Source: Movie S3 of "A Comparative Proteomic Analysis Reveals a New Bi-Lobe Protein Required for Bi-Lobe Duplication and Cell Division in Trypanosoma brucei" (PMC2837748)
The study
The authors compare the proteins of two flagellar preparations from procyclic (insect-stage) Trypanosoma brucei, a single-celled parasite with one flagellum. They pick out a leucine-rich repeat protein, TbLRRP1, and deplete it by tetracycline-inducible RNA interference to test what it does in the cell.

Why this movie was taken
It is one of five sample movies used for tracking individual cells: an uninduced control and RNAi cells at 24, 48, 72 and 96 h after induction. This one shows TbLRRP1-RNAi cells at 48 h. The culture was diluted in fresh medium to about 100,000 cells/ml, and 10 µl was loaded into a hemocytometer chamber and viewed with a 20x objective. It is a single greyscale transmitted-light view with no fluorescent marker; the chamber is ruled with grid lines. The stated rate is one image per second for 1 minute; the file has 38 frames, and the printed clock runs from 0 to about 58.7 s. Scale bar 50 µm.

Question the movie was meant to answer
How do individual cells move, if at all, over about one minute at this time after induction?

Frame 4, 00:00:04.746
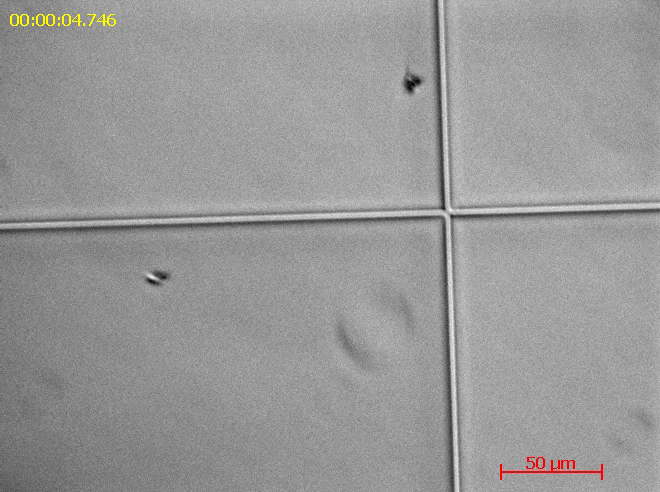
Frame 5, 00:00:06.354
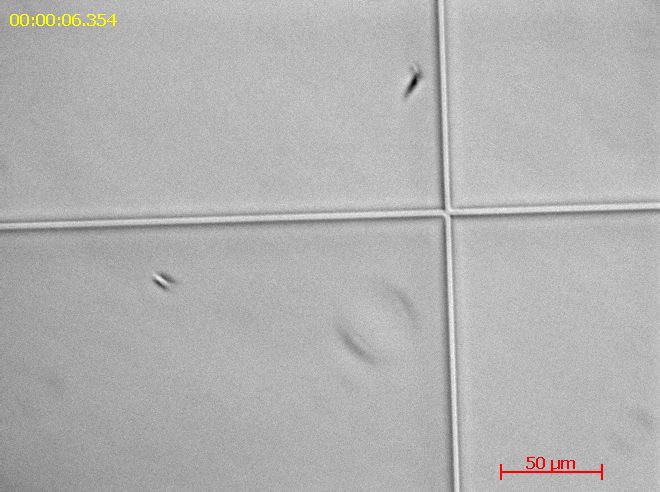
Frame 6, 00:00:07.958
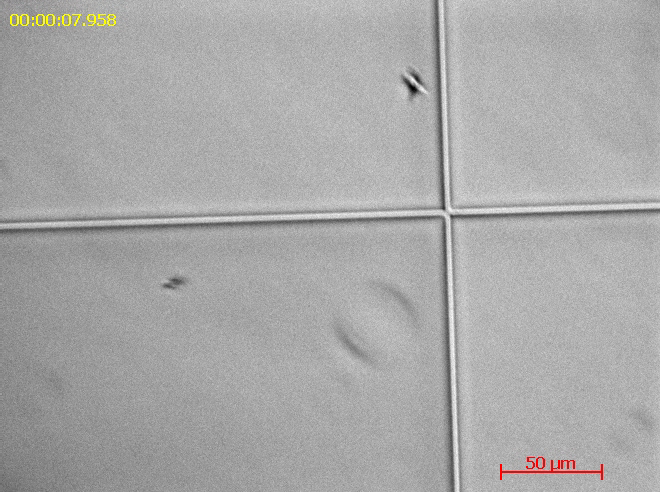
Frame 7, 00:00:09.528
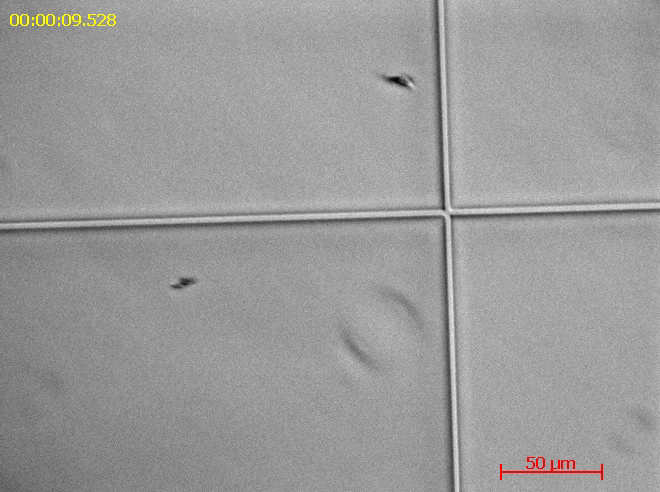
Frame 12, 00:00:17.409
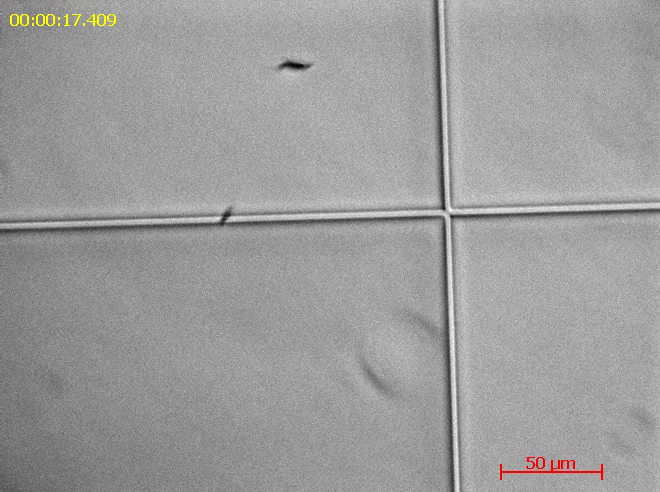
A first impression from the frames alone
A sharply focused swimmer is persistently short, which tilt does not easily explain. In the close-ups of frames 8-10 this cell is about 13-15 µm long, against roughly 18-20 µm for the other tracked cell when sharp (frames 1, 24-26). The notes put the shortness down to tilt. However, it stays compact and in or near focus for about 11 s while travelling some 45 µm or more. If a 19 µm body looked about 13.5 µm long because it was tilted about 45 degrees, and it swam along its axis, it should have changed depth by a similar distance and blurred strongly. A truly short body is therefore a serious alternative. In T. brucei, body length is tied to the flagellum and its attachment zone, and other work links TbLRRP1 loss to failed duplication of these structures. A short daughter with a short attachment zone is a possible early phenotype at 48 h, while swimming persists. Normal size variation and unequal division are also possible.

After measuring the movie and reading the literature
Short swimmer seen with and without gene depletion
One gene-depleted parasite looks about a third shorter than its neighbour for over 20 seconds of swimming, but one of two measurable cells in the untreated control looks just as short, so the gene depletion is not needed to explain it.

Limits first: these movies carry no marker and no depth calibration, so neither true body length nor its cause can be tested, and each holds only one to three measurable cells.

A trypanosome's length follows its flagellum and the zone attaching it to the body, so a persistently short swimmer after TbLRRP1 depletion could suggest a faulty daughter. The target really is short in projection: 12.2 µm (11.1-12.8) in frames 8-15, against 18.5 µm for the other tracked cell, and below 14.5 µm in 15 of 15 frames, 7-21. The long cell's only values below 14.5 µm are two fragments of one split outline in frame 6. Blurring the long cell to matching contrast leaves it at 17.7-18.3 µm, so focus is not the cause.

Tilt is less likely but open. The cell moves 45 µm nearly straight, its visible axis roughly along its motion. A steady 49° tilt with axial swimming implies about 52 µm of depth change, which stable width and darkness argue against. Yet the cell is defocused before frame 8 and from about frame 22, its leading end fades gradually, and a sharp control cell shortens to as little as 11.9 µm in 3 of 29 frames, though for at most two in succession.

The key comparison is the uninduced control. One of its two measurable cells is short: 12.3 µm (10.2-15.4), below 14.5 µm in 9 of 10 frames, travelling 48 µm beside a 17.2 µm cell. Thus RNAi is not needed for this appearance. Against a general claim, none of the four measurable cells at 24, 72 or 96 h is persistently short, and the control cell might itself be projected. In this movie 1 of 2 sharp cells is short, or 2 of 3 with a less sharp cell, so no change in proportion can be judged.

The source paper's tracking figure shows velocity only; flagellum and attachment-zone lengths are given for binucleated cells. The short new zone at 48 h was measured in undivided cells, and zoids reach at most about 5%. The nearest paper opened, PMC6771564, shows that normal new-flagellum daughters are shorter, including in 29:13 cells; the roughly 5 µm deficit comes from its main dataset in another line. The RNAi line here is 29.13.

Conclusion: the observation stands and a truly short body is favoured (inferred). Its link to TbLRRP1 is unsupported. Ordinary length variation, possibly a young daughter, is best (0.60), then projection (0.25), RNAi-related progeny (0.12) and artefact (0.03). Nothing is left as new beyond one example.

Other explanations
(a) Projection of a normal-length cell (tilt, helical path, faint thin anterior end), 0.25. For: defocused before and after; the leading end fades more gradually than the other in the frames profiled; the control short cell also enters from defocus, so the control match does not exclude this; the S1 long cell, while sharp, dips below 14.5 µm in 3 of 29 frames (down to 11.9 µm). Against: those dips last at most 2 frames, the target's 15; a steady 49° tilt (acos 12.2/18.5) with axial swimming would mean ~52 µm depth over 45 µm lateral travel, unlikely with stable width and darkness at NA 0.4 (inference, depth uncalibrated). (b) RNAi-related short progeny (short-FAZ daughter or zoid), 0.12. For: new FAZ 6.3 vs 10.6 µm in 1K2N cells (Table 1); zoids a few percent at 48 h, at most ~5%; 2 of 3 S3 cells look short if the less sharp one is counted. Against: control cell equally short; the paper measured short FAZ only in undivided binucleated cells. (c) Scale, focus or threshold artefact, 0.03: against it are the blur test, the 30%-of-peak length (10.1 vs 14.8 µm) and identical scale bars.

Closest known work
PMC6771564 (opened): in normal procyclic division, including 29:13 cells, new-flagellum daughters have shorter body, FAZ and flagellum, ~5 µm shorter than later 1F1K1N cells in the main dataset. Same: life stage, parent line, similar size gap. Differs: mostly stained cytoskeletons, not unstained live swimmers; no TbLRRP1 RNAi. Left as new: nothing but the description of one such short live swimmer, whose daughter identity is inferred. PMC2837748 (opened): TbLRRP1 loss shortens the new FAZ in undivided 1K2N cells. PMC4827413 (opened for passages only): FAZ regulates cell length. Abstracts only: PMC4541047, FLAM3 RNAi shortens FAZ and alters shape; PMC3448667, centrin2/3-depleted cells enlarge.

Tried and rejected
Mask using bright and dark pixels replaced by dark-only masks, since defocus rings and exposure flicker at grid lines inflated areas. Automatic linking swapped identities, so cells were picked by checked coordinates. A check stopped with an error after three cells. A check was an empty run. Blur tested as cause and rejected. Depth could not be calibrated, so tilt is argued against, not ruled out. Excluded as unsuitable: a control cell at the frame edge (about 10.6 µm, only 2 sharp frames) and the defocused S5 objects. The less sharp S3 cell (frames 24-32, median 12.8 µm, 8.1-14.3, contour up to 16.3) crosses a grid line and is partly defocused.

